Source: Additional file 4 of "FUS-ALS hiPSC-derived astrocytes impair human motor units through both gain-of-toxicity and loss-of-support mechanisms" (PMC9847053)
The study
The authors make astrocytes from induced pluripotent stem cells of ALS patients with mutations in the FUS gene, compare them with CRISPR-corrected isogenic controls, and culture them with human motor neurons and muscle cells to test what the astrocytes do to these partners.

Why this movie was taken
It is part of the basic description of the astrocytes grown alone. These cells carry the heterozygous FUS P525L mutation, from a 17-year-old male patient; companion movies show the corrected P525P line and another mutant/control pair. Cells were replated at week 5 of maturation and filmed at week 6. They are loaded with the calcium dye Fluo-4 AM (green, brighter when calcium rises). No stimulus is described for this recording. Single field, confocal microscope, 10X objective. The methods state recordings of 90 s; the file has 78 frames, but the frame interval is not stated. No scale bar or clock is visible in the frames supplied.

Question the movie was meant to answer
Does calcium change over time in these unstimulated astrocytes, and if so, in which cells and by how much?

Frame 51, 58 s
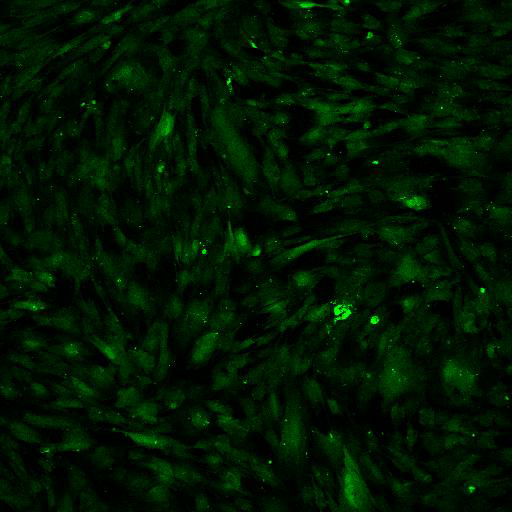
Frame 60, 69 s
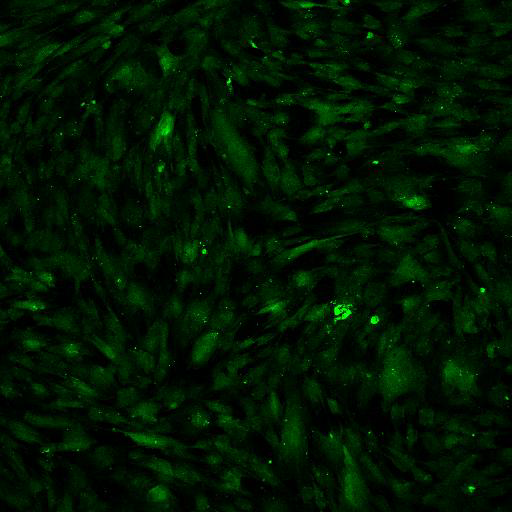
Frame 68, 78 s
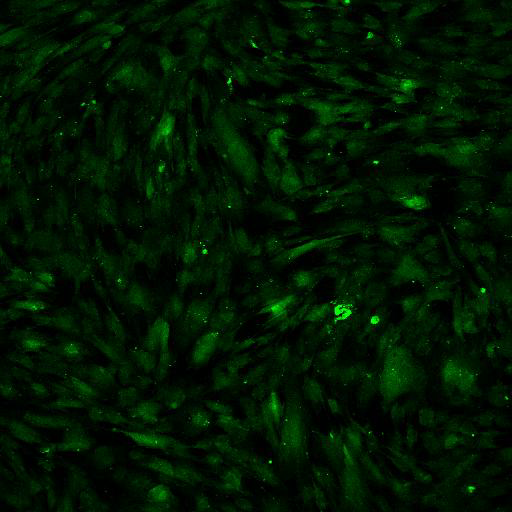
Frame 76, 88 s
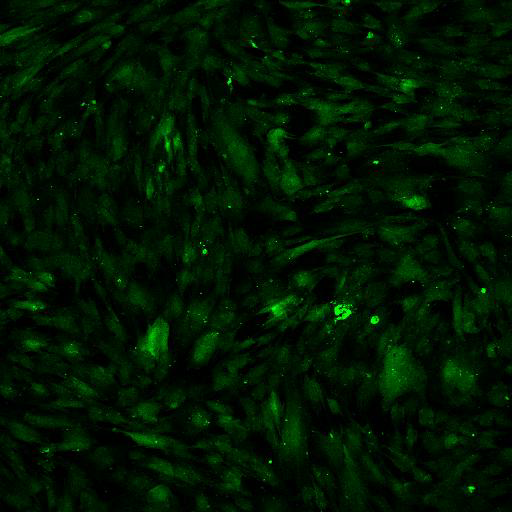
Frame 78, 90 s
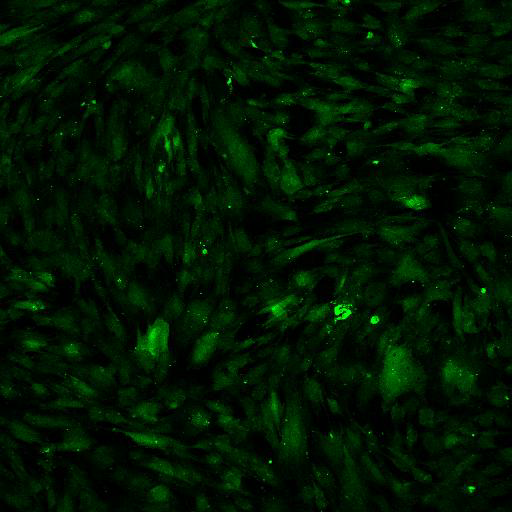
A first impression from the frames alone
A calcium rise takes more than 10 s to cross one broad cell profile, and the last side to respond becomes the brightest. Seen: one curved margin brightens at about 72-74 s and holds at a modest level. The signal then fills inward, and at 84-90 s the opposite, lower side becomes brightest and gains a ragged extension, with a darker seam between two bright bands. Established: regenerative IP3-receptor waves usually cross a cell in a few seconds, and calcium flowing passively from a source should weaken with distance. Inference: either release stalled at one margin until a threshold was crossed (a local domain with poor ER continuity or slow IP3 build-up), or two stacked cells fired with a contact delay. The seam makes the second reading serious.

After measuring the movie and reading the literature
A slow calcium front across adjoining astrocyte profiles
In one patch of unstimulated ALS-mutant astrocytes a calcium rise took about 14 seconds to spread from one side to the other, probably over two or three touching cells, and similarly slow spread and slow starts are common in this movie and its companions.

The question was whether one broad astrocyte profile in an unstimulated FUS P525L culture takes more than ten seconds to fill with calcium, and whether release stalled inside one cell. The test that would settle the second part, a membrane or nuclear label, does not exist here, so the number of cells is inferred.

The delay is real in this one event. Calcium rises first at the upper-right margin at 71-74 s and stays at a modest plateau. The middle-left ramps gently, then climbs steeply after 82 s; the lower-left fires at 84-87 s and a ragged extension appears last. The half-rise span is 14.2 s. Saturation, drift, repeated frames and blur do not explain it.

Two striking features prove ordinary. The later part is the brighter in 22 of 42 events across four movies, and here the brightest area is the middle-left, not the last to respond. A slow foot followed by a faster rise occurs in 36 of 42 events.

The onset shifts continuously over the target. Two fixed waveforms fit worse than one delayed waveform (2.6-4.6% against 1.6% unexplained); a neighbouring pair that fires separately gives the opposite ranking. But a single front is not enough either: three fixed components fit slightly better (1.4%), while simulated single fronts favour the front model four- to five-fold. Inside the right strip alone two components also beat the front.

The resting image shows a narrow strip and a separate oval with a darker seam, and the strip stops responding abruptly at its lower end. Spread is slowest within about 2 px of the seam in 5 of 8 rows, but not in the lowest three, and the overall match is modest (rho -0.31, 4.5% of shifted maps do as well). I therefore favour slow spread over two or three adjoining profiles (about 65%) over a threshold domain in one cell (about 20%).

Slowness is not exceptional: 7 of 15 events here, and 1/5, 4/19 and 1/3 in the companion movies, are ordered and take over 8 s. One field per line allows no mutant-control claim. The paper's traces show slow rises, but it measures only peak size and active fraction. If the full 10X field was recorded, an assumption, the speed is roughly 6 um/s, close to 5.6 um/s between human NT2 astrocytes. Slow conditional spread within astrocytes is known in vivo.

This is a genuine but ordinary slow spread. Stalled release, poor ER continuity and slow IP3 build-up are untested.

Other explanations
(a) Exactly two stationary territories with separate onsets, no spread within either (the reader's refutation): about 7%. For: seam; rank-2 mixing wins inside the strip (0.9% against 1.2%). Against: on the whole target hard two-waveform leaves 4.6%, mixing 2.6%, front 1.6%; a neighbouring pair that really fires separately gives the reverse (4.5%, 3.1%, 7.3%); 8 of 8 simulated fixed pairs fit two-component mixing to about 0.1%, unlike the data.
(b) One cell in which weak release crosses a threshold late: about 20%. For: continuous onset; slow ramp then climb. Against: seam, differing waveforms, silent strip below, single-front model insufficient; slow foot occurs in 36/42 events, so it is no sign of a special block. ER continuity and IP3 were not measured.
(c) Diffusing extracellular signal as sole cause: about 5%. Against: the neighbour at x197-210 stays at 39-42 from 65 s on. Not tested by drug.
(d) Compression, motion, focus or optical bleed: about 3%. Against: no saturation, sub-pixel drift, small blur, flat neighbour.

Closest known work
Nearest: PMC11089000 (opened, passages). In vivo mouse hippocampal astrocytes: calcium spreads from processes to soma over seconds, conditionally; some events fade, read as thresholding. Same: seconds-long conditional spread within astrocytes. Differs: average delay maps, in vivo, arousal-gated.
PMC3342170 (opened): human NT2 astrocytes, mechanically evoked sequential recruitment of neighbours at 5.59 +/- 0.43 um/s. Same: human culture, similar estimated speed. Differs: evoked.
PMC5640625 (opened): cultured astrocyte waves at 22.6 and 9.3 um/s. Differs: mechanical stimulus, many cells.
PMC2928752 (opened): model of threshold IP3 coupling between astrocytes.
PMC6275075 (opened): iPSC astrocytes with GFAP mutations, altered ER and attenuated evoked waves.
PMC6610155 (opened): HD iPSC astrocytes, longer spontaneous transients; nothing spatial in the passages read.
Left as new: only that such slow spontaneous spread is visible in this FUS-ALS/isogenic iPSC culture; a search for FUS astrocyte calcium returned no report of it.

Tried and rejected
Exactly two fixed territories: disfavoured by model comparison, positive-control pair and 8 simulations. One pure moving front: also insufficient, since real data do not show the large advantage that simulated fronts do. Slow foot as a special sign: dropped, 36/42 events. 'Late side brightest' as a rule: dropped, 22/42. Bleed, saturation, drift, duplicate frames: not found. First event table merged separate cells; replaced by onset-gated segmentation. A sharp line in the fitted delay map from (148,333) to (160,350) is not claimed, because direct 25% onsets there are smooth. Withdrawn from my first draft: 'each side separately fits a moving front' (the strip does not prefer it), and 'slowest at the seam' as a firm statement (only 5 of 8 rows). Mutant-control difference (7/15 against 1/5): not claimed, one field each.

